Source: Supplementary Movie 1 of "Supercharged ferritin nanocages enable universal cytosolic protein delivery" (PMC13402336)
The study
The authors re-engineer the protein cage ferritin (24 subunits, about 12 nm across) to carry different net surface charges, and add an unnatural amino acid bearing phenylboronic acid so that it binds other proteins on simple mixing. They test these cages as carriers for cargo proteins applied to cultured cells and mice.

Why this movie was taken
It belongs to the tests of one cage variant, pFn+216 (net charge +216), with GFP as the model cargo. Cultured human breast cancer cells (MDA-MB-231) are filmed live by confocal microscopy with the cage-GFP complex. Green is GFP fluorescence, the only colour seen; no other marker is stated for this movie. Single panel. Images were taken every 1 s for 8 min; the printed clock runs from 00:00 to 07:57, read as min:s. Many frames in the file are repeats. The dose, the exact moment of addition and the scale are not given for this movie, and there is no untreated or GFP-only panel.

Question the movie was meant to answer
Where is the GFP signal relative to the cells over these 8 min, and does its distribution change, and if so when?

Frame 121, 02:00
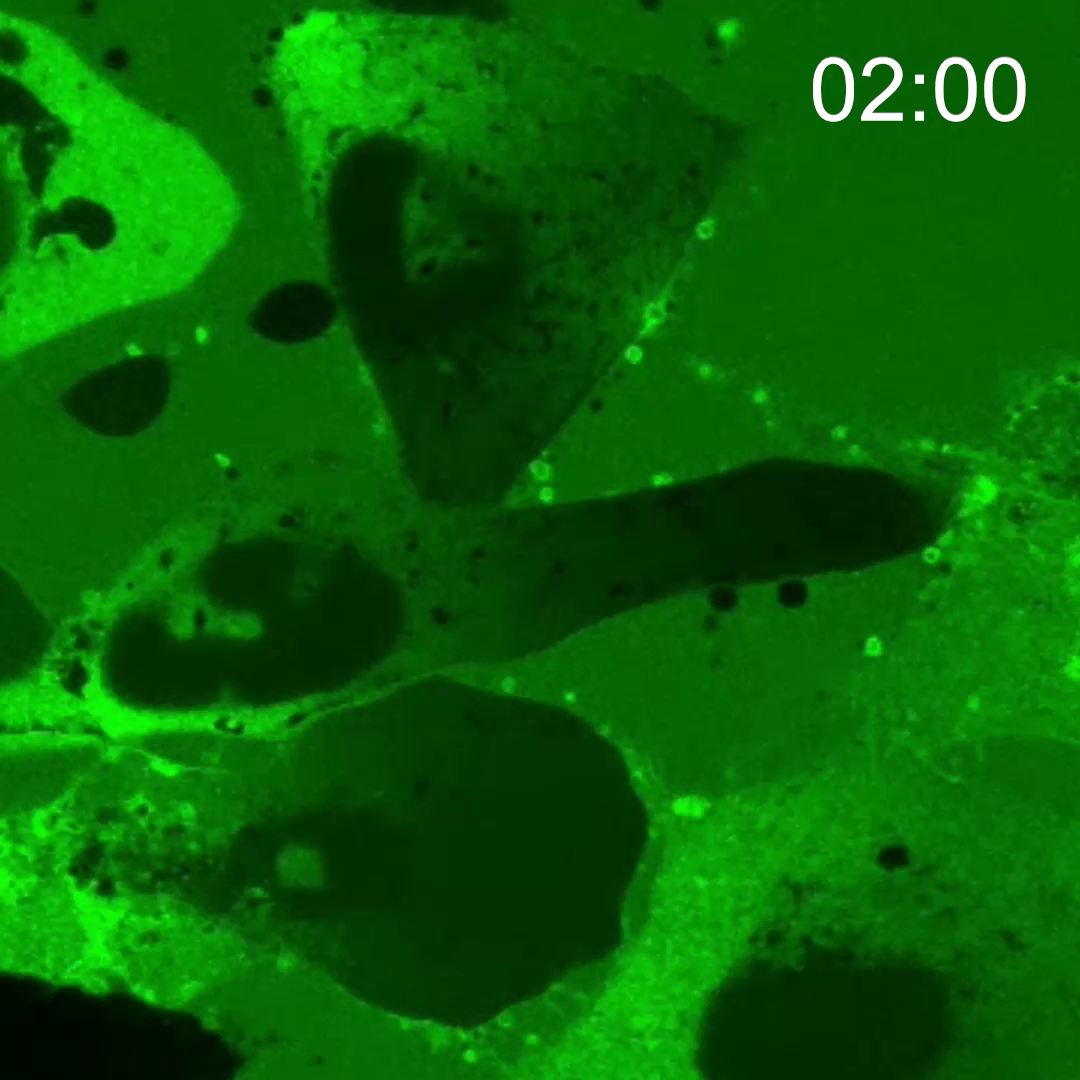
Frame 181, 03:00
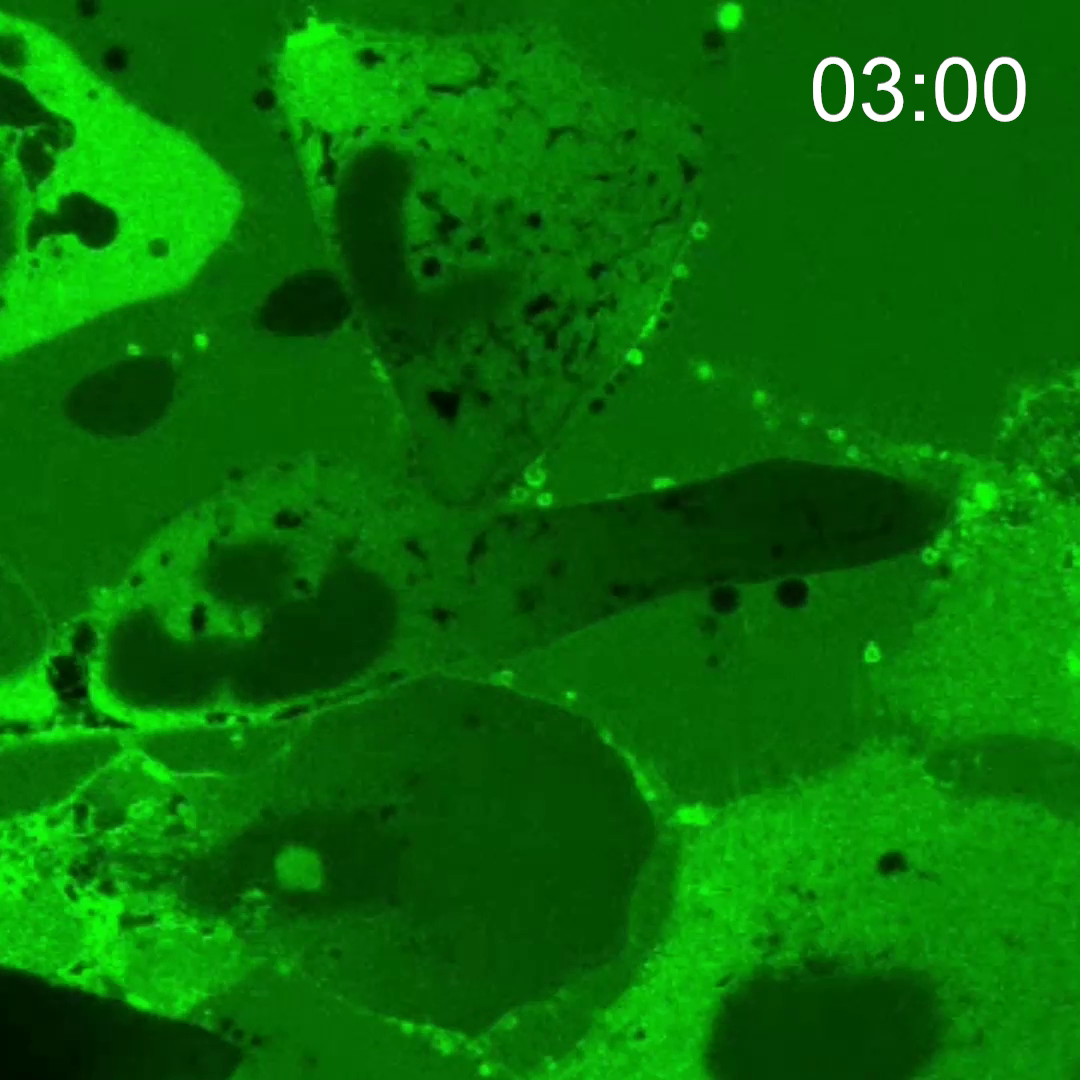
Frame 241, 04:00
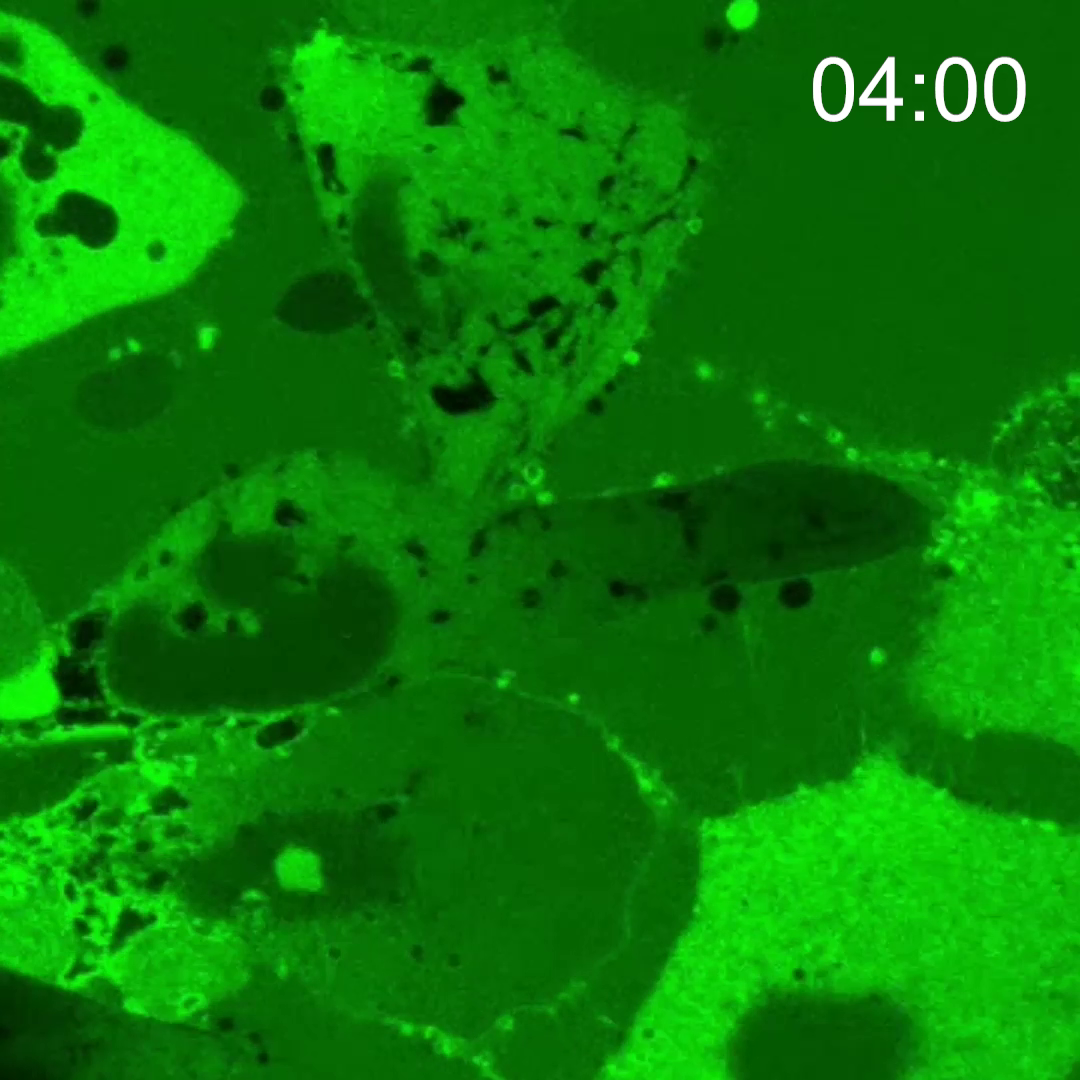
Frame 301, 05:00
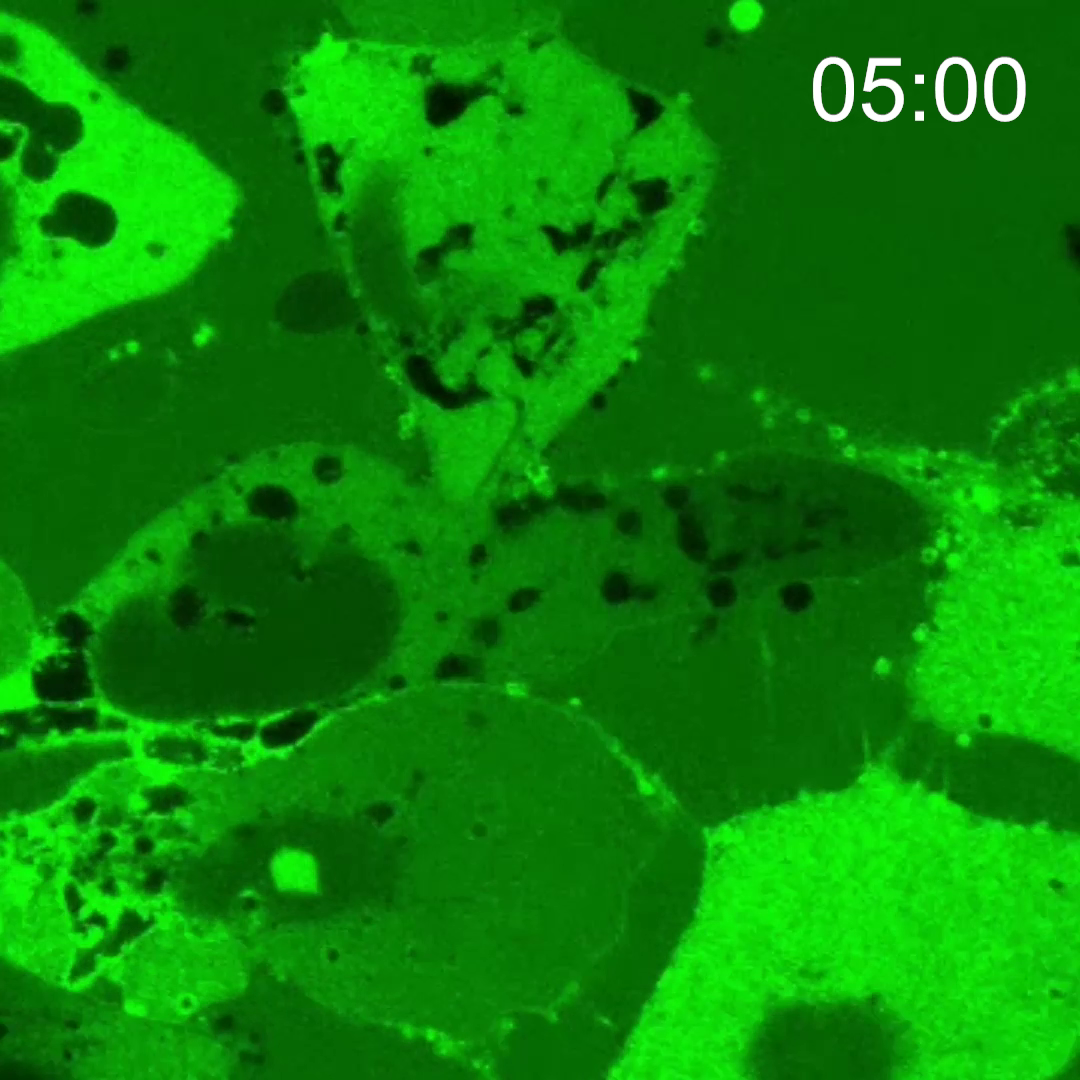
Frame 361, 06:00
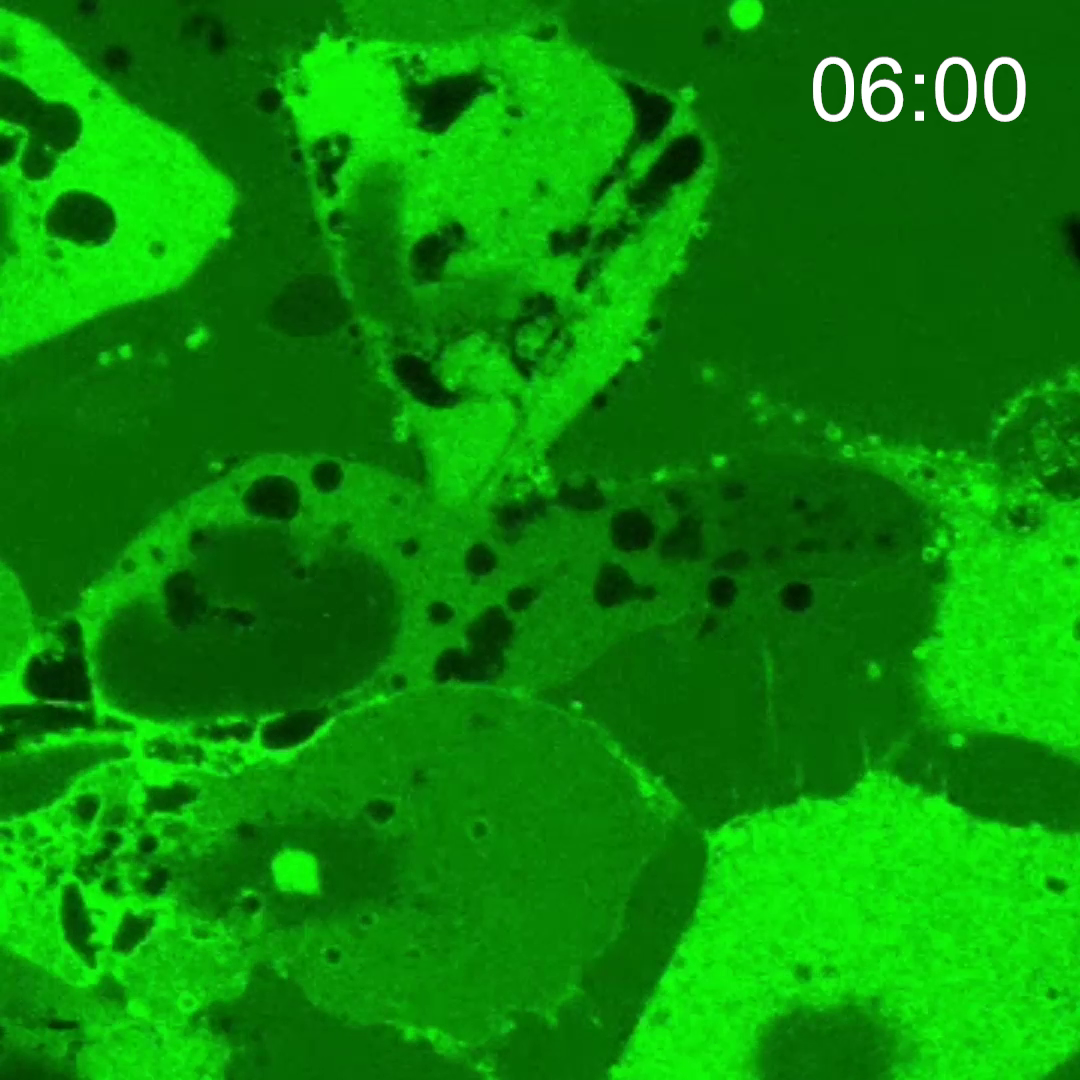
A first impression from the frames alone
The most heavily loaded cells show little vacuolation, and the lower-right cell loses its dark organelles. Frames: perinuclear dark organelles in the lower-right cell thin out from about 02:00 to 04:00, and a prominent dark spot disappears at about 03:24-03:38. Afterwards only small scattered holes remain, although this cell is among the brightest. The upper and middle cells, more slowly or less loaded, develop large voids. Inference: vacuolation does not simply follow cargo dose. The organelles may have become permeable and filled, or left the focal plane as the cell retracted and thickened.

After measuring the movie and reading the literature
One cell's dark organelles vanish; cause untested
As one cancer cell fills with green protein its dark internal compartments disappear from the imaged slice, probably because the cell shifts in depth, while three other equally bright cells are full of large vacuoles.

The test that would settle this, a z-stack with organelle markers, does not exist for this movie, and there is no second movie or untreated control. Everything below is one field and one optical section.

The comparison in the finding fails. Of the five brightest regions (219-232), three are 19-28% vacuole by area and two, the lower-right and right-edge cells, are nearly free. The upper-left region had the highest load over time and was vacuolated throughout. The right-edge cell is mostly out of frame. Across seven hand-drawn regions vacuole area and brightness do not correlate detectably (Spearman 0.1-0.4, p>0.4), which is too few to show independence. What survives: cells of similar brightness can look very different in one plane.

The loss in the lower-right cell is real in that plane. Dark cytoplasmic area falls from 1.9% at 02:00 to zero at 04:00. The prominent spot stays dark to about 03:14, then is almost gone in the next distinct image. The file has only about fifty distinct images, so the step may take up to about 10 s. This was the only abrupt loss: one in ten hole-steps here, none in 656 in four other cells, though those steps revisit the same holes. The steady bath and lack of saturation rule out display scaling.

The cause is untested. I favour depth movement at about even odds. The nuclear section shrinks by three quarters, its right edge blurs, the cell edge retracts until about 04:00, and two of three dark extracellular bodies keep their contrast, so there was no large general refocus. Against this, the upper cell's nucleus also narrows and pales while voids grow there, so nuclear shrinkage is not specific; another edge measure showed no blurring; the third body lost contrast; and the spot went in one step. Rupture, fusion or expulsion of that one compartment is the main rival. General leakiness is unlikely, because holes elsewhere in the cell persist, grow and deepen after 05:00.

Supplementary Fig. 10D prints this field, with the spot at 120 s and not at 240 s, but describes only uptake. Figs 3 and 4 and Supplementary Figs 9 and 15 do not address it, nor do the review passages searched. The nearest opened paper, PMC6669444, reports ER vacuolation with toxin-induced membrane permeability.

Verdict: a correct local observation in one cell, an overstated comparison, and most likely, but not proven, a focal-plane effect.

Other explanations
1. The spot was one compartment that ruptured, fused or was expelled and so filled or vanished (about 30%). For: one-step loss, 1 of 10 hole-steps here and 0 of 656 in four other cells; its floor rises from 0.20 to 0.32 in the preceding minute. Against: other holes in the same cell stay dark and deepen; a rising floor is also what out-of-focus light gives; no marker.
2. Perinuclear dark patches dispersed or were masked by GFP haze in a thicker cell, as cytoplasm rises from 112 to 229 (about 15%). For: they thin slowly. Against: does not explain the abrupt spot loss. It may act together with depth movement.
3. Compression, repeats or display scaling (about 5%). For: heavy compression and repeats. Against: steady bath, and beads and voids elsewhere survive the same step.
4. Nuclear condensation rather than depth change: an alternative reading of the main evidence for the best explanation, not excluded.
5. A true cell-to-cell difference in vacuolation independent of load: not separable from a single section, partial framing and n=7.

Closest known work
PMC6669444 (opened, keyword passages) is the nearest paper opened: sub-lytic pore-forming toxin makes HeLa ER vacuolate while cells become permeable to dye, shown by ER marker and EM. Same: membrane entry together with vacuolation. Differs: toxin, not a cationic cage; the passages read do not compare load with vacuole area cell by cell. What is left as new is only the loss of dark structures in one loaded cell, with unknown cause.
Not opened, seen as search listings only: PMC9606270 (polycations entering the cytosol directly), PMC5199013 (drug-induced ER and mitochondrial vacuoles in MDA-MB-231), PMC13678465 (paraptosis review).

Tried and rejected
- First void measure included the lower-right cell's retracting edge and gave a false 1-4% late void area; redrawn inward with four thresholds. The same measure finds 19-28% voids in four other cells (positive control).
- Middle-cell nucleus area jumps with segmentation (44k, 27k, 39k px); replaced by line profiles, still noisy (one 177 px outlier, edge widths 3-37 px).
- Bodies as focus control: 2 of 3 stable, 1 not.
- The round region may be an organelle-free lobe, so it is a weak counter-example.
- Right-edge cell's possible void at the frame edge: 0-27 px, too small to count.
- Hole-steps are repeated looks at the same holes, so 0 of 656 is not 656 independent holes.
- Tests that cannot be run: z-stack, lumen markers, untreated or GFP-only control, more fields.

